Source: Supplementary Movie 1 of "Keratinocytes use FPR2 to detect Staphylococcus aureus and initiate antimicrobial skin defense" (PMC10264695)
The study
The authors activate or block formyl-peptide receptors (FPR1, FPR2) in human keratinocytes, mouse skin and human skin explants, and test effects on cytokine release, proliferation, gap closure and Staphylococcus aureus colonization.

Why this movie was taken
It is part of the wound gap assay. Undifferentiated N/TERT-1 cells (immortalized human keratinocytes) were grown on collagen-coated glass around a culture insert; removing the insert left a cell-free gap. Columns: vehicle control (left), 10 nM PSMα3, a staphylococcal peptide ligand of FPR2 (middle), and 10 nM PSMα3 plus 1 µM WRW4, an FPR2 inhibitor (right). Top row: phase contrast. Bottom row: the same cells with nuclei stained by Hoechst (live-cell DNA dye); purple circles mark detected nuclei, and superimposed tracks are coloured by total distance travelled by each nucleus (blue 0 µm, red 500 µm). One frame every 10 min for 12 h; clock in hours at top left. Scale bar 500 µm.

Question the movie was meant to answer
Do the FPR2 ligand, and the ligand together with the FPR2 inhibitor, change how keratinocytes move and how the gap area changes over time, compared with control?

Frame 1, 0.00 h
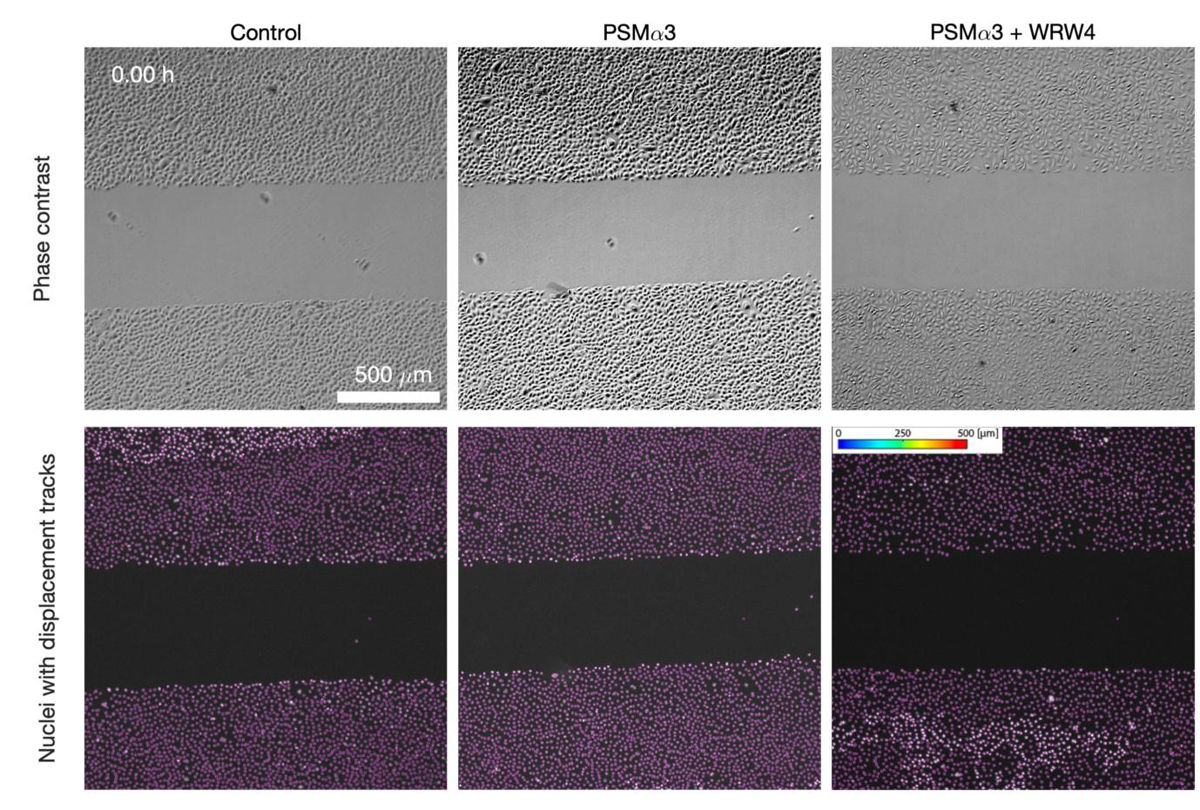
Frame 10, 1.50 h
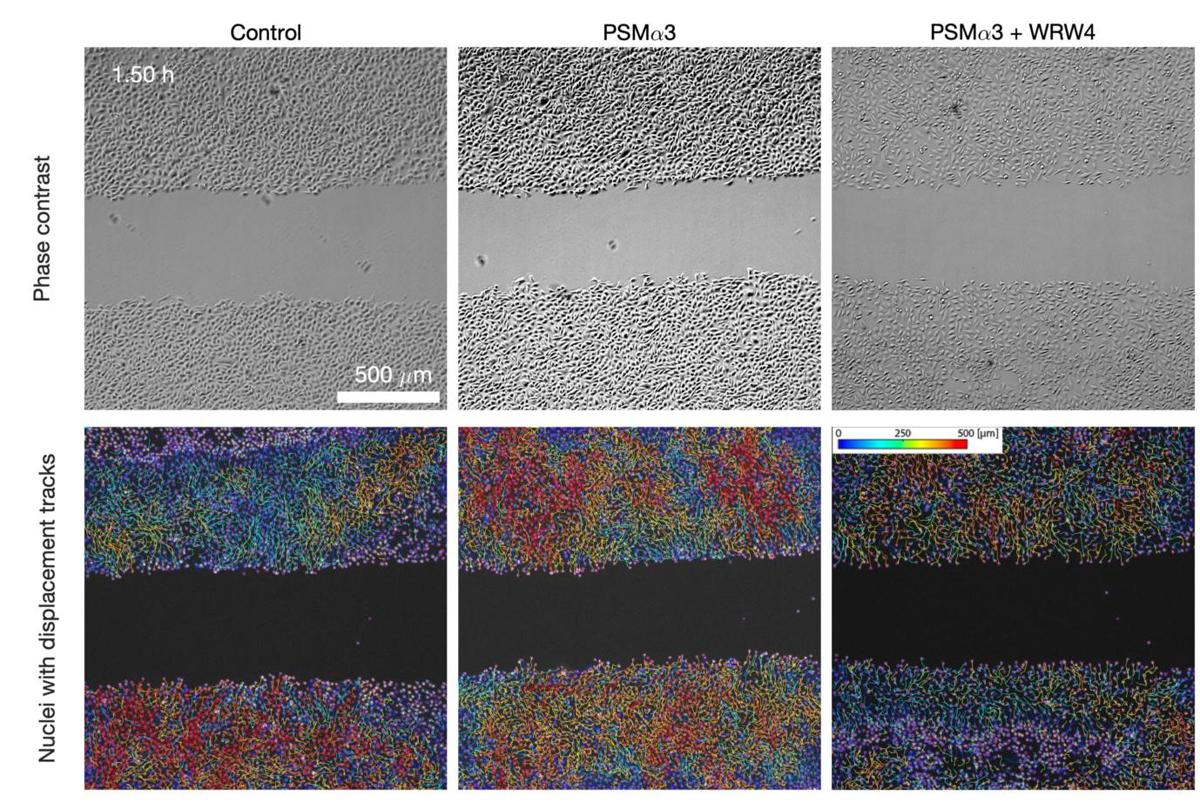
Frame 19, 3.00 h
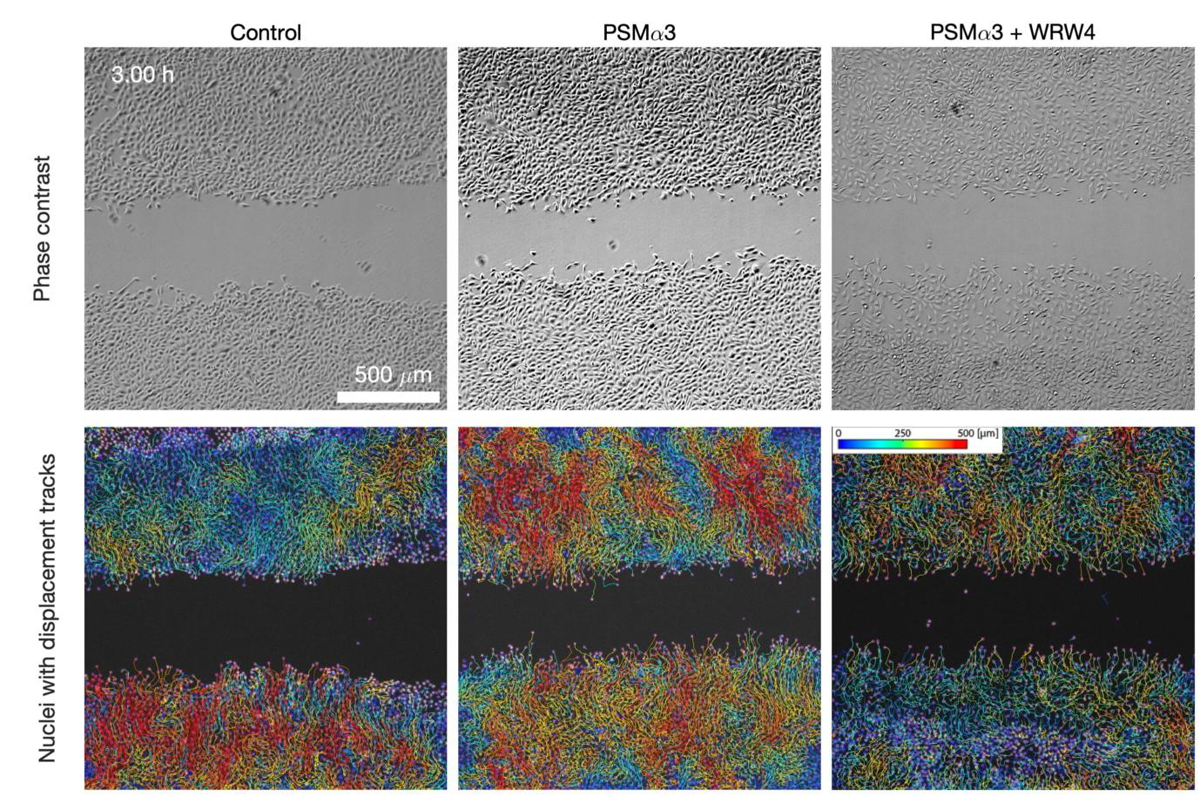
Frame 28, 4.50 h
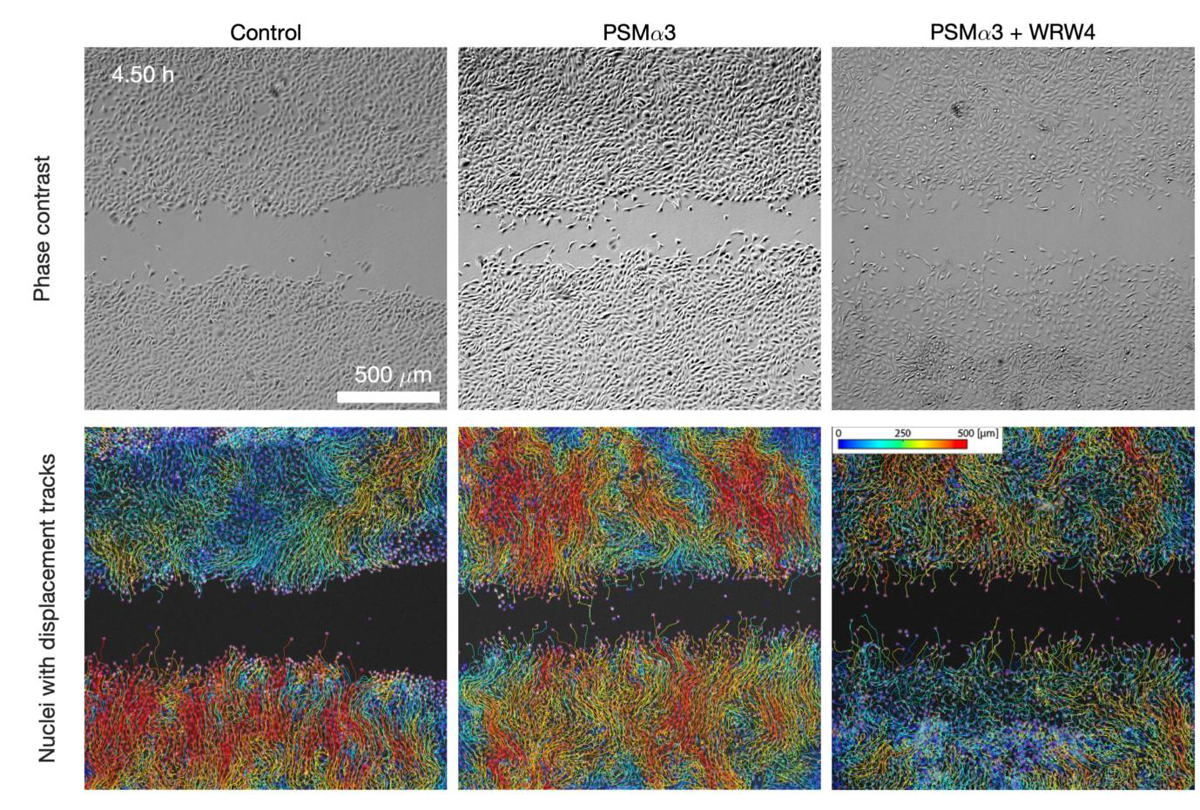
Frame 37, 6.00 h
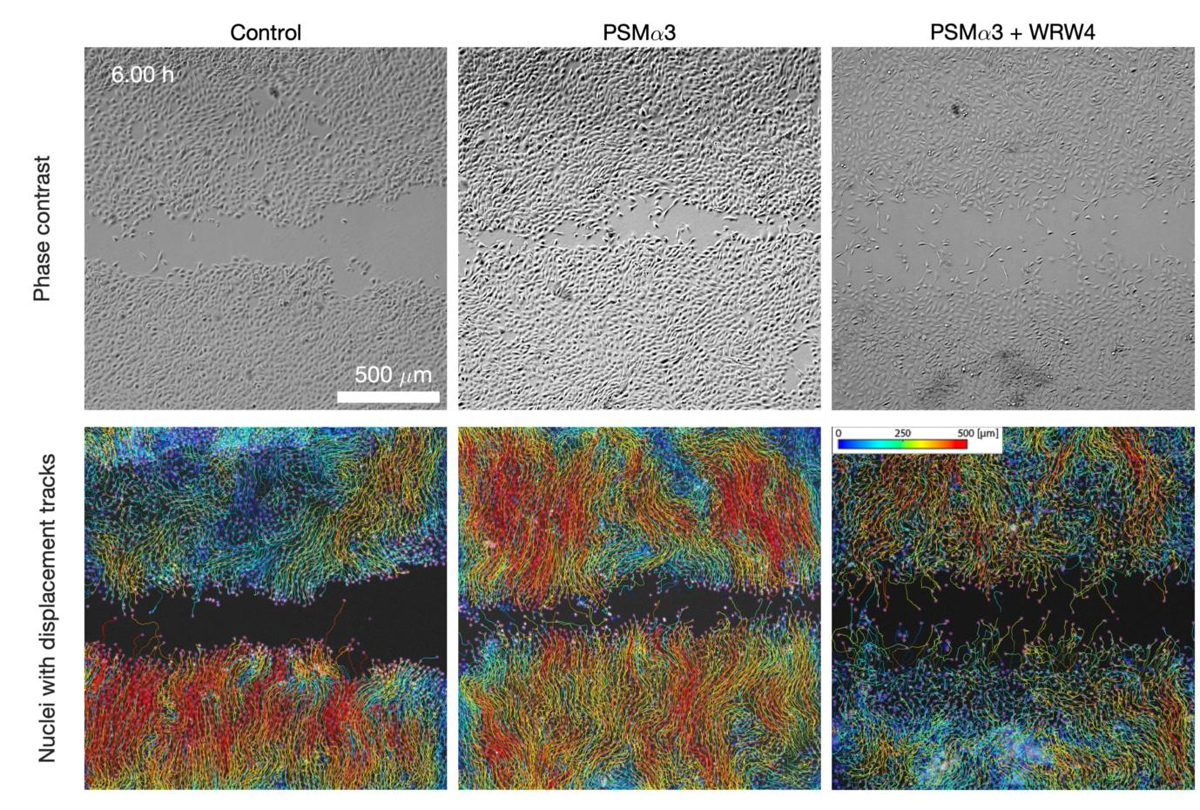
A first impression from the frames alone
WRW4 sheets start first, stall from about 3.5 h, then recover after about 8 h. Seen and measured in the earlier notes: closure is about 100 µm by 1.5 h with WRW4 against 65 µm with PSMα3 and 45 µm in control. It then falls to less than half its earlier rate, and both sheets later reach over 30 µm/h. A receptor blocked from the start would not simply predict the fastest start. Inference: initial spreading may need little FPR2 while sustained coordinated advance needs more. Alternatively a sparse sheet may start fast, thin until pull is no longer transmitted, then recover as followers arrive. Inhibitor loss could explain the recovery.

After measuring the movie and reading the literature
One skin-cell sheet thins, stalls, then refills
In the one filmed well with the bacterial peptide plus FPR2 blocker, edge cells set off early and never slowed, but too few cells followed on the lower side, so the gap filled sparsely for hours until more arrived; whether the drug caused this is untested.

The tests that would settle the cause cannot be run: there is no WRW4-alone, density-matched, re-dosed or receptor-null well, and one well carries the finding.

When the insert is lifted, edge cells crawl into free space, and the sheet stays whole only if cells behind follow. In the PSMα3+WRW4 well the start was early: the gap narrowed by 102-106 µm in 1.5 h, against 71 µm with PSMα3 and 47 µm in control. Closing then slowed from about 80 to about 30 µm/h. Nuclei, counted independently of phase texture, confirm this in the lower half: 107 cells/mm2/h entered at 2-3 h, 13-40 at 5-8 h, about 100 later. The upper half shows no comparable stall. By quarters of each sheet, influx halved and then recovered in 4 of 8 in this well (3 lower, 1 upper), 0 of 8 in control and 0 of 8 in PSMα3. Recovery in area is weak and depends on threshold; in cell number and sheet velocity it is clear.

"Stall" misnames what the cells do. The pioneers kept going until the two sides met near 5.7 h, while the dense edge behind them fell back. Nuclei behind the lower edge thinned from 949 to 765/mm2 and later reached 989. So leaders outran followers. This part is seen, and it supports the first reader's second alternative with one correction: the lower margin was not sparse at the start (control 952/mm2), it became sparse.

Why followers lagged is untested. I lean, at about 50%, to this sheet's own mechanics: two sheets in the same medium behave differently, and quarters whose rear was already advancing stayed better supplied (rho 0.83-0.98 in five of six settings). But this is fragile: a deeper window gives 0.24, it fails in PSMα3, and three control quarters whose rear moved away did not stall. The untreated upper control sheet has a velocity dip and recovery (27, 9, 35 µm/h), so that part needs no inhibitor, but its influx never collapsed. A drug contribution remains possible (about 20%); a staged need for FPR2 fits poorly, as the pioneers' advance was sustained.

The source paper's mean of three experiments (Figure 3E) does not show the fastest start or a clear stall, and Figure 3F plots a peak, dip and rise of speed in every arm. Figure 3D pictures this well's scattered margin. Supplementary figures do not address the gap.

Nearest opened work: MDCK fronts pulling delayed followers (PMC5990758). What is left as new is one keratinocyte example of a slow thin-and-refill cycle.

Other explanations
(a) FPR2 block contributes to the scattering or stall: about 20%. For: stall-and-recovery in 4 of 8 WRW4 quarters and 0 of 16 others. Against: one well; mild in the upper sheet; not in the mean of Figure 3E; no WRW4-alone gap data. The specific version, 'initial spreading needs little FPR2, sustained advance needs more', is about 8%: the pioneers sustain their advance.
(b) Sparse from the start: about 10%. Against: nuclei behind the lower edge at 0 h were 949/mm2, control 952, PSMα3 1015. For: other nuclear row counts are about 10-25% lower. Across quarters, higher phase-counted starting density went with less later influx, the opposite of the rival (per-well thresholds).
(c) Inhibitor loss explains recovery: about 5%. Recovery spreads forward from the rear (kymograph); not tested by re-dosing.
(d) Counting artefact: under 5%. The highest texture threshold makes the gap appear to regrow, but Hoechst nuclei confirm the stall.
(e) Remaining, about 10%: other well differences (collagen, adhesion, seeding, toxicity), unresolved.
For the fast START alone, the unstated delay between insert removal and first frame is an untested and plausible cause.

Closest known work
NEAREST OPENED: PMC5990758 (Tlili 2018, passages). MDCK sheets without division: front cells pull followers, which polarize after a delay, and when the follower speeds up the front can too; density falls and velocity rises near the front; a stretched front cell can reach a limit of detaching. Same: front thinning and delayed recruitment. Differs: regular backward waves, MDCK, no FPR drug, no hours-long retreat of a dense front.
PMC4109844 (Zaritsky 2014, passages opened): backward waves of acceleration, stretching and directionality after wounding, amplified by HGF; free-front, contact and post-closure phases. No edge-thinning stall reported in the passages read.
PMC10264695 (source, opened).
Abstract only: PMC6110746 (followers select leaders), PMC7235313 (polarisation wave model), PMC6256120 (WRW4 competition and HUVEC scratch).
Left as new: only a single keratinocyte example of one slow thin-and-refill cycle, in one well, cause unknown.

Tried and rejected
Threshold artefact (nuclei confirm the stall). Stage drift (1-2 px in the first 0.5 h only). Repeated frames. Sparse lower margin. Bright rear nuclei as predictor of influx: rho -0.04 over 24 quarters, 0.29 in WRW4. Minimum density as predictor: rho -0.18 over 24, 0.81 in WRW4. Rear motion as a general predictor: not in PSMα3, and fragile to window depth in WRW4 (0.24). A first claim that the stall follows from the rear moving AWAY was withdrawn: only 2 of 8 WRW4 quarters did so, and 3 of 3 such control quarters did not stall. PIV reads a synthetic 1.3 px shift as 1.11, so speeds are about 15% low. Checks returned nothing and were replaced by 13, 35 and 36. Searches for this behaviour found no exact match.

